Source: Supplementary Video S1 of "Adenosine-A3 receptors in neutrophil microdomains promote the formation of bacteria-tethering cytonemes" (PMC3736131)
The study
The authors use live confocal imaging of neutrophils isolated from the blood of healthy volunteers to ask where the A3 adenosine receptor sits on the cell and what part it plays in neutrophil behaviour, including migration and responses to bacteria.

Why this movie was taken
It is one of two videos of neutrophils exposed to Escherichia coli. Neutrophils are labelled with the general membrane stain Vybrant DiO (green); bacteria are stained with the nucleic acid dye SYTO 83 (orange). The dim red specks are not explained. No receptor drug is mentioned for this video. In the general imaging method, cells are on fibronectin-coated glass in HBSS at 37 °C, with confocal slices every 0.5 µm shown as projections or 3D renderings; this one appears to be a 3D rendering. Single panel. Frame interval, time of bacterial addition and scale are not given; the file has 199 frames, only about 27 distinct.

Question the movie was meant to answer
How do neutrophils behave, in shape and at the cell surface, when exposed to bacteria, and what happens to bacteria near them?

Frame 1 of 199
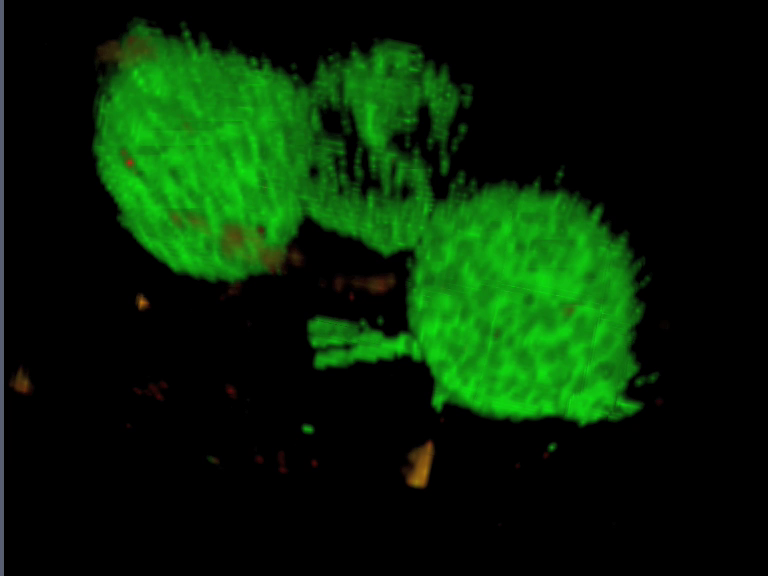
Human neutrophils hunt bacteria by sensing their products, such as formyl peptides, through surface receptors. Those receptors drive actin to push out membrane, so the cell can crawl, touch and finally engulf its target. Neutrophils can also bind bacteria away from the body with thin membrane tubules called cytonemes [PMC7014225]. They release ATP, which surface enzymes break down to adenosine, and adenosine receptors such as A3 feed back on neutrophil behaviour. Here DiO outlines the neutrophil membranes and SYTO 83 marks E. coli nucleic acid, so the movie can test whether the cells reshape their surface toward bacteria and whether those bacteria are moved or captured.

At the start, two neutrophils have compact, rounded bodies and no broad leading edge; the fringe along their upper margins probably comes from the stacked slices, so it is not evidence of ruffling. Between them, DiO labels a patchy third region, probably another neutrophil only partly captured in the stack. One neutrophil already extends a forked process, about half a cell diameter long, into the open space; it could be a filopodium-like extension, a cytoneme or other membrane tether, or a retraction fibre left on fibronectin. Several SYTO 83-positive bodies, probably single or clumped bacteria, lie free of the cells, while fainter signal overlaps the neighbouring neutrophil. This view cannot tell whether that signal is bound, engulfed or simply in line with the cell. No capture is shown yet.

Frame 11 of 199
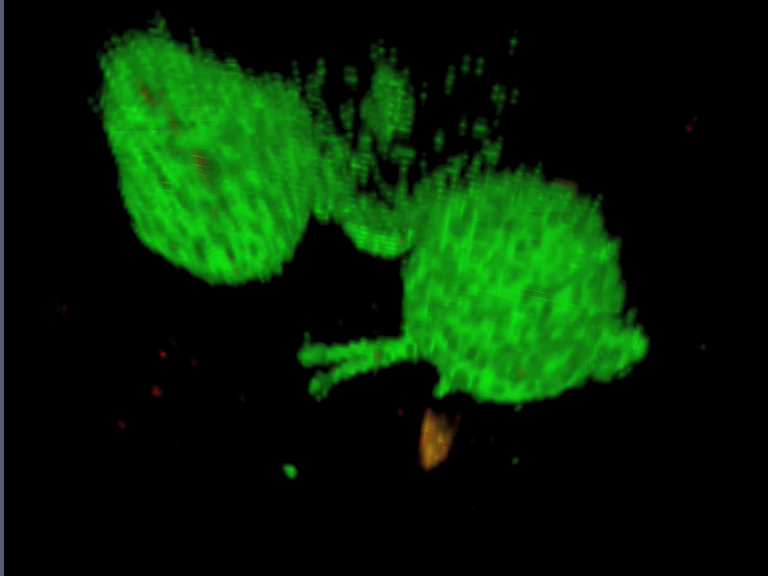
The neutrophils are remodelling their surfaces while staying put, as cells do when cortical actin pushes out in places without committing to one front. The neutrophil with the forked process has turned a small point on its opposite side into a blunt lobe, probably an actin-driven pseudopod, although a bleb is possible. The other full neutrophil has changed from rounded to tapered, suggesting early polarization.

The forked process persists at about the same length, but its branches have separated and their tips have shifted while its base stayed in place. That weakens the idea of a retraction fibre firmly pinned to fibronectin and favours a flexible extension or tether.

The large SYTO 83-positive body now lies closer to this cell, still with a gap and no visible link to the process, so drift could explain the approach. Several other bacteria are no longer visible, but no uptake was seen; they may have left the imaged volume. The third neutrophil's patchier DiO probably reflects incomplete sampling.

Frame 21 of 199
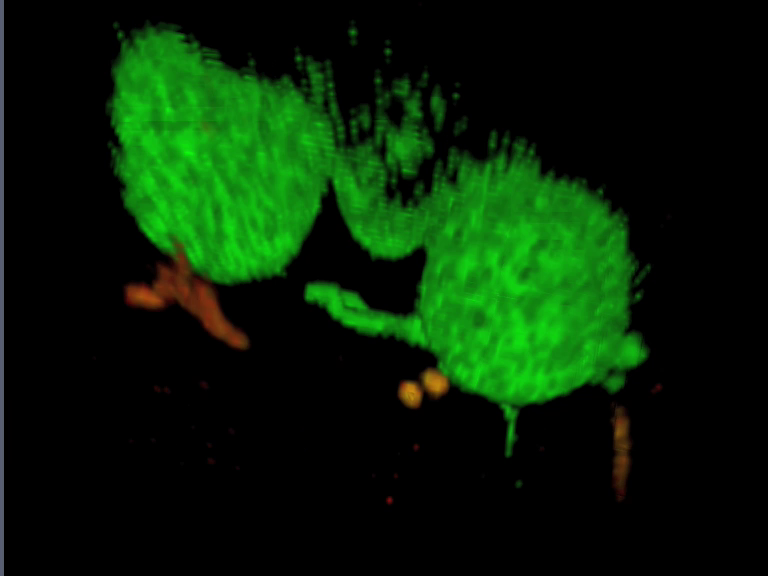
The neutrophils keep probing their surroundings from fixed positions, and the forked process behaves like a flexible, cell-attached extension. It has swung about its base toward the gap between the cells, its two branches now lie almost together, and its length is similar. Brownian motion, fluid flow or cytoskeletal activity could swing it. The same cell has put out a second, thinner process from its underside. Neutrophils are known to form slender membrane tubules (cytonemes) as well as actin-based filopodia, but DiO cannot separate these. Its blunt lobe has narrowed to small knobs, so that protrusion was not sustained.

Bacteria now lie at the cell margins: two compact SYTO 83 bodies near the forked process's base, one apparently touching the cell, and a branched cluster against the tapered neutrophil. Neither process clearly holds any, so chance arrival remains possible. The SYTO 83 signal over the tapered cell has mostly faded, which argues against stable uptake there.

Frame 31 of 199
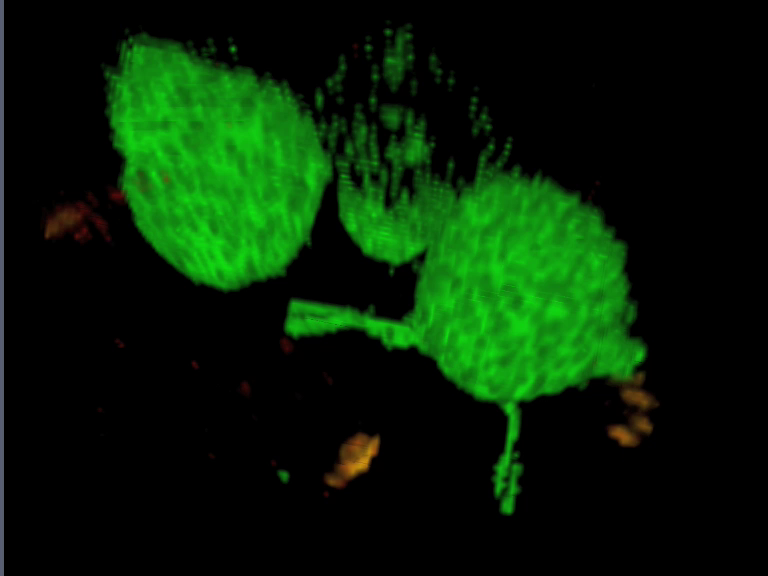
The neutrophil with the forked process is now extending membrane at a second site while its body stays in place. The thin process on its underside has roughly doubled in length since the last view, so it is growing rather than just swinging. Actin polymerization in a filopodium could drive this, as could membrane flowing into a cytoneme-like tubule. The forked process has straightened and reaches slightly farther. Its broad end and the ragged sides of the new process may be real branching, or movement while the slices were collected.

Neither process has visibly captured bacteria. The compact SYTO 83 bodies are gone from the forked process's base, and an elongated body now lies free between the two processes, possibly the same bacteria moved away. The cluster at the tapered neutrophil has also gone, leaving fainter signal beside its flank. These contacts therefore look transient, without evidence of uptake. On the opposite side, the small knobs have become one blunt lobe, with several bacterial pieces at its edge, the closest contact now visible.

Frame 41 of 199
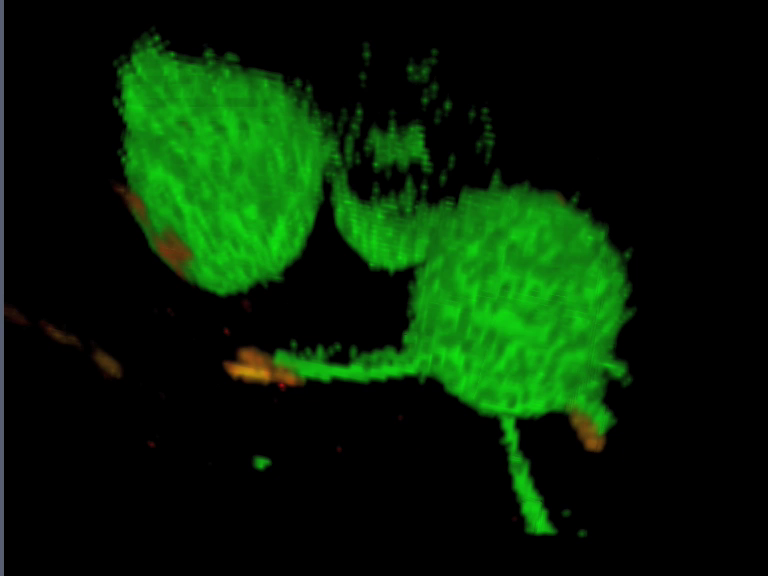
The neutrophil now has bacteria at the end of one of its long processes, the first sign that these extensions may catch targets beyond the cell body. The formerly forked process has closed into a single slender strand of slightly greater reach, and a SYTO 83-positive clump overlaps its tip. Adhesion to membrane receptors or surface sugars could hold bacteria there, but a chance encounter or overlap in depth would look the same. The clump may be the body that lay free between the processes. Holding it while the process moves would be stronger evidence.

The underside process has swung outward with little further lengthening, so its rapid growth has slowed. On the far side, the lobe has split into a small knob and a lower projection with an elongated bacterial body alongside. SYTO 83 signal has stayed at this site across two views, which favours attachment if these are the same bacteria. Other bacteria lie along the tapered neutrophil's flank, but no membrane encloses any of them, so engulfment is not shown.

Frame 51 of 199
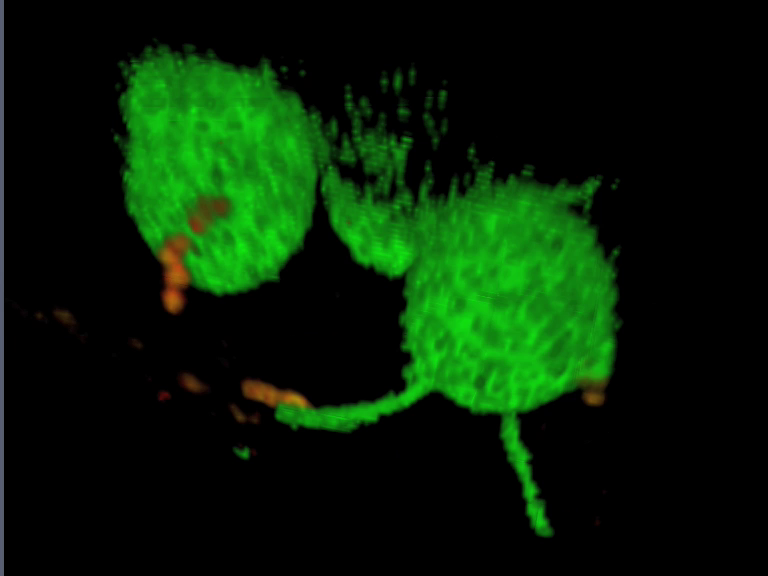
The neutrophil now appears to be keeping hold of bacteria on its long process, the stronger test of attachment raised at the last view. The process has bent from nearly straight into an arc at about the same length, and a SYTO 83-positive clump is still at its tip, shifted the same way. The clump now lies lengthwise against the tip, so it probably pivoted on an adhesive contact, though shared drift or a new arrival is possible. Other SYTO 83 bodies form a broken row leading from the open space toward the tip in both views. The tip may therefore hold one end of a longer chain or filament, parts of which lie outside the imaged volume; in the companion movie, E. coli do form filaments longer than a neutrophil. The smooth bend favours a pliable membrane tubule over a stiff actin bundle.

On its far side, the lower projection has retracted and the bacterial signal now sits against the cell body, as if drawn in with it. The underside process has not lengthened.

The tapered neutrophil has rounded slightly, and a beaded bacterial chain runs from beyond its margin across its body. The dimmer stretch could lie behind or inside the cell, so uptake remains unproven.

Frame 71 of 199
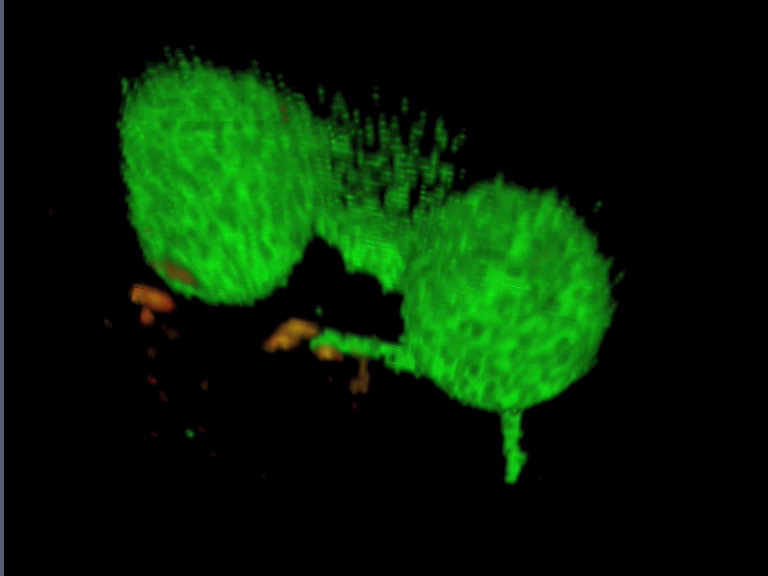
The neutrophil is now shortening its long process with bacteria still at the end, so a captured target is moving toward the cell body. The process first kept its length as its arc began to straighten, then lost nearly half of it by the latest view. A SYTO 83-positive clump stays at its tip throughout, and when the tip swings toward the gap between the cells the clump swings with it, which strengthens the case for adhesion over chance overlap. Further bacterial pieces lie along the shaft. Membrane tension or membrane flow back into the body could reel it in, as could actomyosin pulling.

The underside process, with no visible bacteria, has shortened by a similar fraction, so retraction does not seem to need cargo. Tilting in depth could mimic some of this. The cell body is rounder, and the bacteria on its far side are gone, weakening the earlier impression that they were drawn in.

The tapered neutrophil has lost most of its taper. The bacterial chain first came to lie almost wholly within its outline, then gave way to pieces at and just outside the margin. If these are the same bacteria, lying within the outline did not mean uptake.

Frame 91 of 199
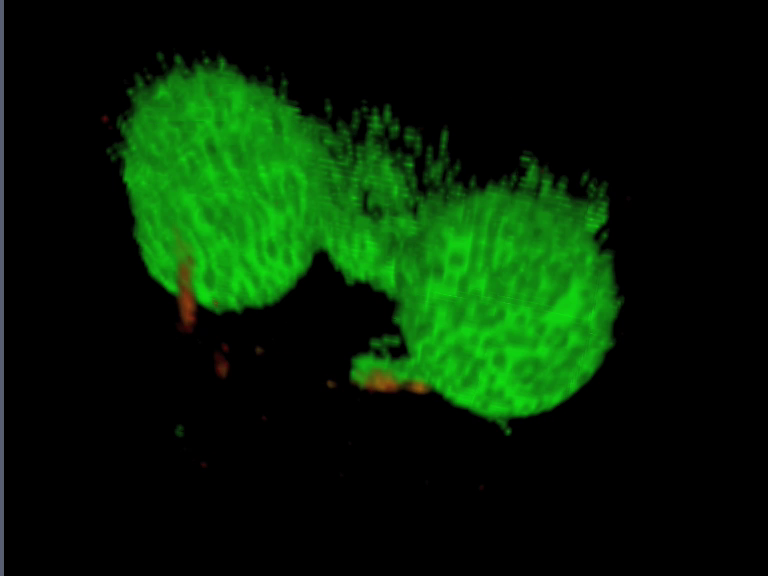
The neutrophil keeps retracting both processes, and the one carrying bacteria has brought them close to the cell body. That process has lost roughly another 40% of its length and thickened into a stub, as if its membrane were being gathered in; tilting in depth would shorten it but not obviously thicken it. SYTO 83-positive bodies that extended beyond its tip now lie along its flank and base, supporting delivery of attached bacteria, although some have disappeared from view. Ragged membrane beside the stub might be an early phagocytic fold, but nothing encloses the bacteria.

The underside process, with no visible cargo, has almost vanished, so retraction is probably a cell-wide change in tension or membrane flow rather than a response to cargo alone.

At the tapered neutrophil, a bacterial chain has turned end-on and now straddles the margin, dimming over the cell. Its outer body has gone, but whether it detached or the chain moved inward is unclear, and uptake remains unproven.

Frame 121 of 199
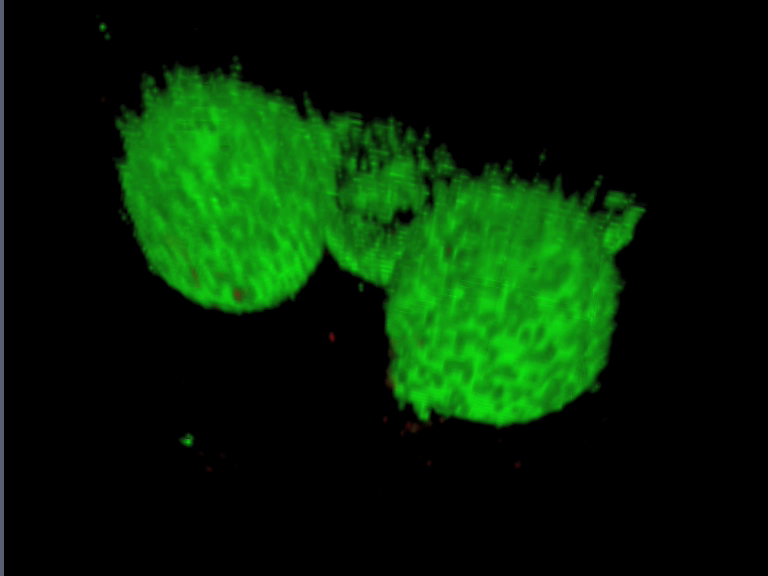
The neutrophil has finished pulling in its bacteria-bearing process, and the captured bacteria are now at the body surface, where phagocytosis could begin. The stub first shrank to a short neck holding a SYTO 83-positive clump against the cell. A small process then reappeared with a bacterial body at its base, and now only a ragged, squared-off corner of membrane remains. Bacterial signal there has broken into dim pieces along the flank and just below the cell. No phagocytic cup is resolved.

At the tapered neutrophil, the chain that straddled the margin came to lie almost wholly within the cell outline and then faded to two faint spots. The chain may have moved inward, or pivoted behind the cell where DiO masks it.

SYTO 83 signal falls almost to nothing across the whole field in these same views, beside both neutrophils and in the free pieces between and below them. A fall shared this widely is not evidence of uptake at either cell. Dispersal out of the imaged volume, dye loss or bleaching would dim bacteria everywhere, and uptake could be hidden among them.

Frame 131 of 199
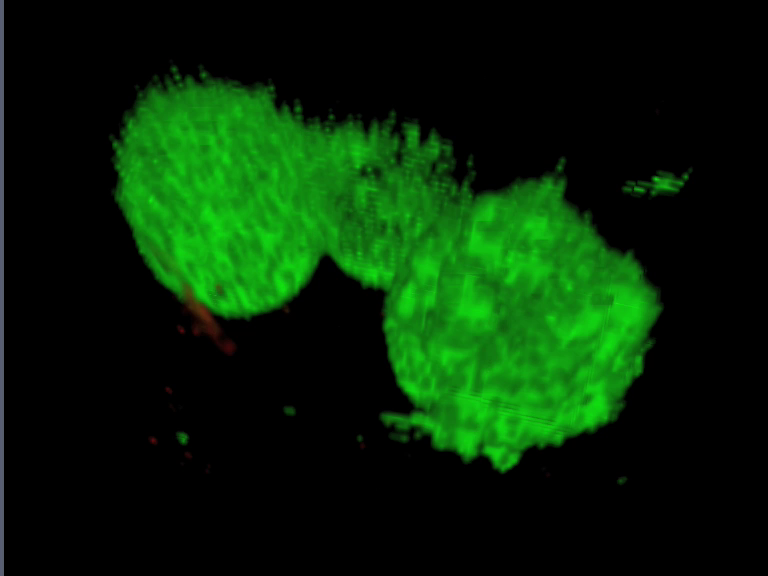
The neutrophil that reeled in bacteria has switched from a compact, rounded body to a broad, angular one, the largest change in its body shape so far. Its visible outline has grown by more than a quarter in one view, while the tapered neutrophil's has stayed the same, so a change of magnification or tilt of the whole view cannot explain it. Its side facing the other neutrophils stays in place while the far and lower margins push outward and become knobby, so it is spreading asymmetrically rather than drifting. Actin-driven ruffling and stronger adhesion to fibronectin probably drive this, perhaps triggered by bacterial contact. The third neutrophil's patchy membrane has also filled in somewhat, so a shift in the depth sampled may add to the apparent growth. A thin process has reappeared near the old retraction site, without visible bacteria. The SYTO 83 pieces there are gone, which fits uptake, loss or masking by DiO equally well.

The far-side lobe has vanished, and a DiO-positive strip lies beyond the margin; it may be shed membrane or a process whose link is unresolved.

At the tapered neutrophil, now rounded, an elongated bacterial body again crosses the margin. If it is the earlier chain, it was probably behind the cell or on its surface; a new arrival is also possible.

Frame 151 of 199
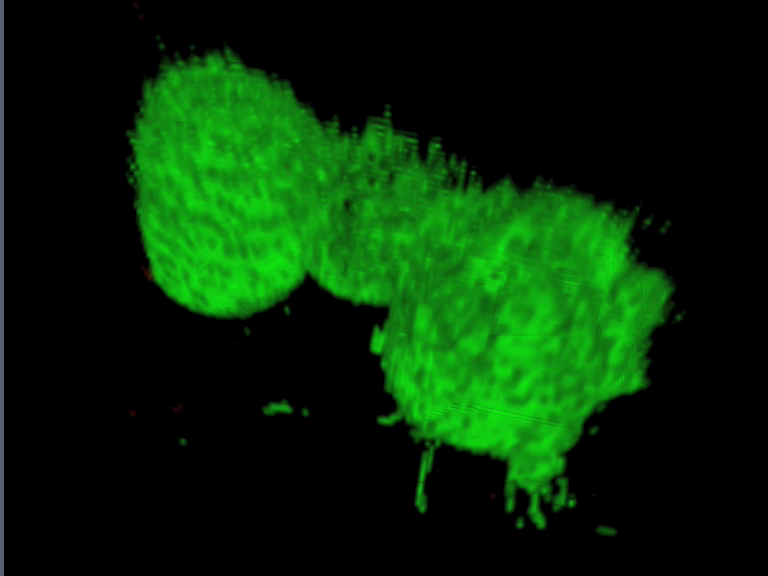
The neutrophil that had spread is now concentrating its protrusion into fingers and lobes, so retraction of its earlier processes did not end its probing. Its knobby lower margin first drew out into a projection with several tips and two curved fingers beside it. Those fingers then gave way to one straight, thin strand, while the projection narrowed into a stalk ending in a tuft. A broad lobe also pushed out on the far side. Local actin bursts probably drive the lobes, while the thin strands could be filopodia or membrane tubules. None carries clear SYTO 83-positive cargo, so capture is not repeated here.

The DiO-positive strip beyond that cell shrank and vanished without a visible link, while other DiO fragments lie free; shed membrane is possible.

The tapered neutrophil has elongated again. The bacterial body crossing its margin came to lie along its flank, then dwindled to a faint remnant. Pivoting on a surface contact could explain the first step, but detachment, uptake, masking or bleaching could explain the loss.

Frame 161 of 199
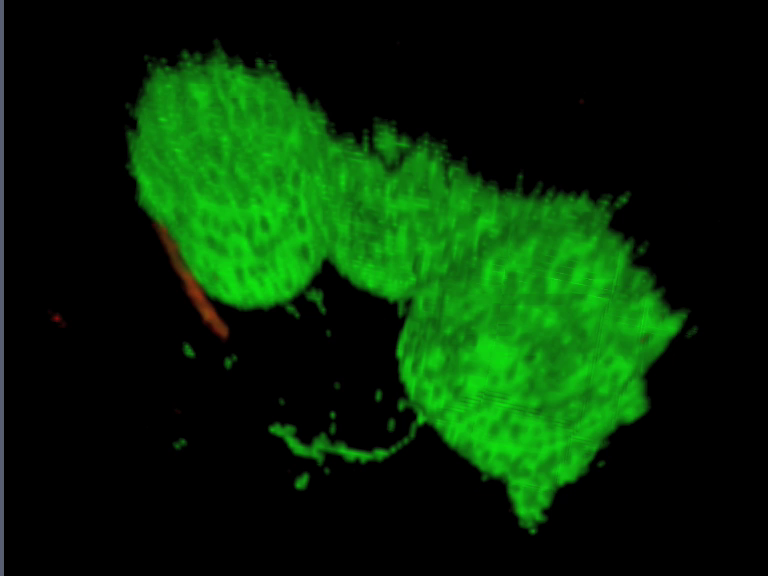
The neutrophil has again reached out with a long process, showing that it can rebuild these extensions after retracting them. A thin, curved strand now runs from the corner where a short hooked stub stood, spanning more than half a cell diameter and ending in a ragged, branched tip. Its flexible curve and beaded base suit a thin membrane tubule (cytoneme-like) better than a stiff actin bundle. The tip lies near where a free DiO fragment was last seen, so that fragment may have been part of an incompletely imaged process, weakening my shed-membrane reading. The earlier straight strand has gone or swung into this one, while the tufted stalk has condensed into a pointed projection.

The new process carries no visible bacteria. A long, straight SYTO 83-positive body, probably a chain or filamentous bacterium, instead lies along the tapered neutrophil's flank, where the faint remnant was. If it is the same body, its return argues against uptake or bleaching and favours surface contact with changing visibility; a new arrival remains possible.

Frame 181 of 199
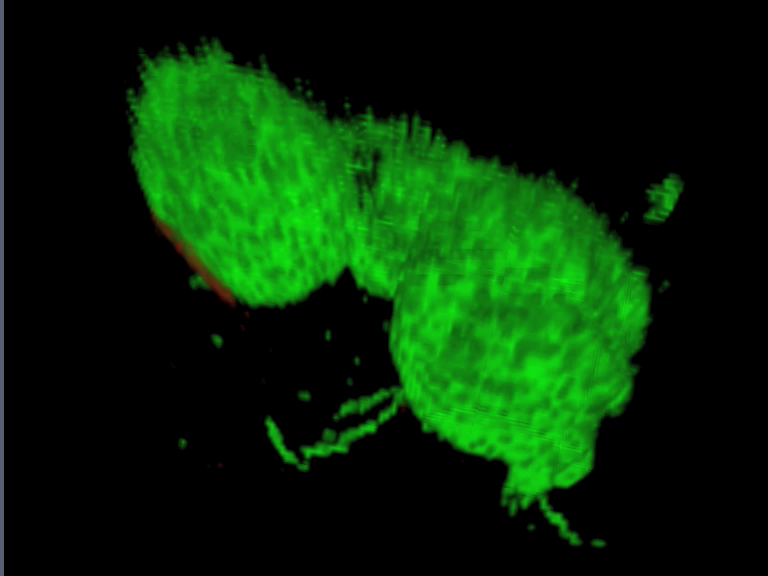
The neutrophil now sustains thin processes while its body rounds up, so these extensions outlast the broader protrusions. The far-side point and lobes retract, probably as cortical actomyosin tension rises. The long process keeps its reach but moves from a smooth hook to a sharp bend near its end, which a stiff actin bundle would be unlikely to do. A shorter second strand at its base persists across views, favouring a real branch or neighbouring tubule over motion during slice collection.

The pointed lower projection has broadened into a lobe with small fingers, and a thin strand grew beside it. None of these processes carries clear bacteria. A DiO-positive fragment beyond the far margin has no visible link to the cell.

At the tapered neutrophil, the long bacterial body has turned from projecting past the margin to lying flush along it, as progressive adhesion might produce. Its SYTO 83 signal is narrower and dimmer, so DiO-labelled membrane may partly cover it, but no cup or enclosure is resolved.

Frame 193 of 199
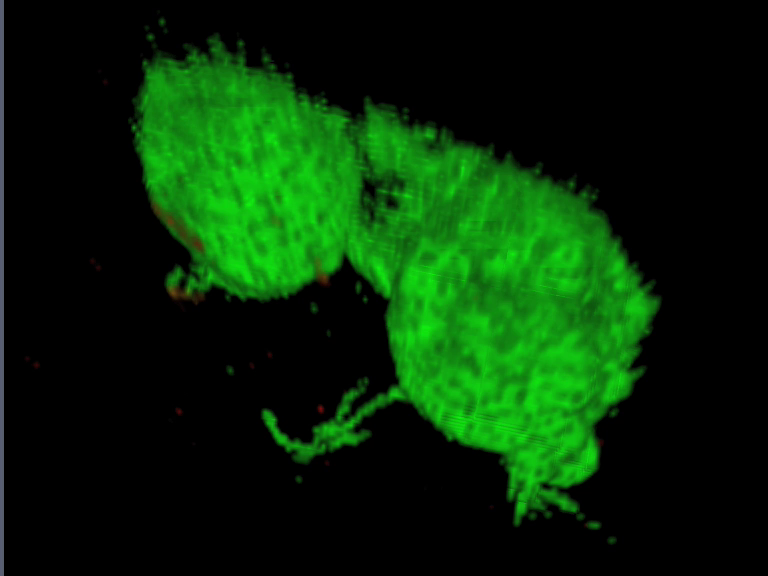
The tapered neutrophil now extends its own small membrane process beside attached bacteria, so membrane-bacterium contact is not limited to its neighbour. A hooked, ragged process stands at its flank, where only a faint DiO fragment lay before, and SYTO 83 signal runs along its outer edge. Local actin growth triggered by bacterial contact could build it, and it might be an early phagocytic fold, but the bacteria lie on the hook rather than inside a closed cup. The long bacterial body now shows only its upper part. Its lower end may have moved onto the hook, broken away or become masked by membrane. Another bacterial piece touches the margin near the third neutrophil.

The other neutrophil keeps its long process, whose sharp bend has relaxed into a curve, again fitting a pliable tubule. The second strand now meets the shaft midway, with its free end toward the body, so my reading of a stable branch at the base is weakened. The process has no clear bacterial cargo, and uptake remains unproven.

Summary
Neutrophils sense bacteria through surface receptors and reshape their membrane, using actin and probably membrane flow, to touch and capture them. Here the cell bodies stay largely in place while DiO-labelled processes extend, bend and retract. One neutrophil has a forked process at frame 1 and another underside process by frame 21, which about doubles in length by frame 31. A SYTO 83-positive clump overlaps the first process's tip at frame 41 and stays with it as it bends (frame 51) and swings and shortens by nearly half (frame 71). By frame 91 the process is a stub with bacteria along its flank and base. The bacteria-free process retracts over the same period. Bacterial signal then fades across the whole field (frames 101–121). The neutrophil spreads asymmetrically, its outline growing by more than a quarter (frame 131), forms fingers and lobes (frame 151), and sends out another long process (frames 161–193) without visible cargo. The tapered neutrophil meets bacteria mainly at its body, rounds up and elongates again, and shows a small process beside bacteria at frame 193. Frame intervals are unknown, so no speeds can be given.

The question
Partly answered. Exposed neutrophils repeatedly change shape and extend long, flexible processes well beyond the cell body (frames 31, 51, 161–193). Bacteria near them apparently stick to one process and are brought to the cell surface as it retracts (frames 41–91), the movie's strongest sequence. The held clump may be part of a longer chain, since a row of bodies leads toward the tip (frames 41–61). Others touch the body and disappear or change position. Only 20 distinct views leave bacterial identity uncertain between them. Engulfment and killing are not shown: no closed cup is resolved, and SYTO 83 loss near the cells coincides with loss across the field. In the companion E. coli movie SYTO 83 also fades far from cells while DiO holds, so lost signal is not a measure of uptake. A bright body at frame 161 shows that bleaching alone does not explain the dark views here. The companion movie shows other neutrophils extending and retracting similar processes, but also with bacteria. Without a bacteria-free control, this movie cannot show that bacteria induce the processes; one is already present at frame 1. It does not test A3 receptors, although A3 ligands are reported to start cytoneme formation [PMC7014225].

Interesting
First, the loaded process brings bacteria to the body rather than being cast off with them. A review of neutrophil cytonemes holds that bound bacteria are shed with the cytoneme and not then phagocytosed [PMC7014225]. Here the empty process retracts over the same interval, each losing nearly half its length between frames 51 and 71. A cell-wide rise in membrane tension or contractility could reel in both, whether or not bacteria triggered it. I am fairly sure of the shortening and unsure of the cause and of what follows. Tension probes, myosin inhibition and sterile beads could test the cause; outside-only bacterial labelling could test whether delivery leads to uptake.

Second, a long process reappears near the corner where the first retracted (frames 131–193). That corner may hold a persistent adhesion or cortical site for making processes. Confidence is low to moderate, from one cell. Longer imaging with actin and integrin reporters, with actin inhibition, could separate reused tubule sites from chance filopodia.

Third, the neutrophil spreads after bacteria reach its body (frames 121–131), while the tapered neutrophil's outline keeps its size. Contact or uptake might switch it from retracting to protruding, but the timing could be coincidental. Confidence is low. Calcium imaging with pH-sensitive bacteria and bacteria-free controls would show whether uptake precedes spreading.

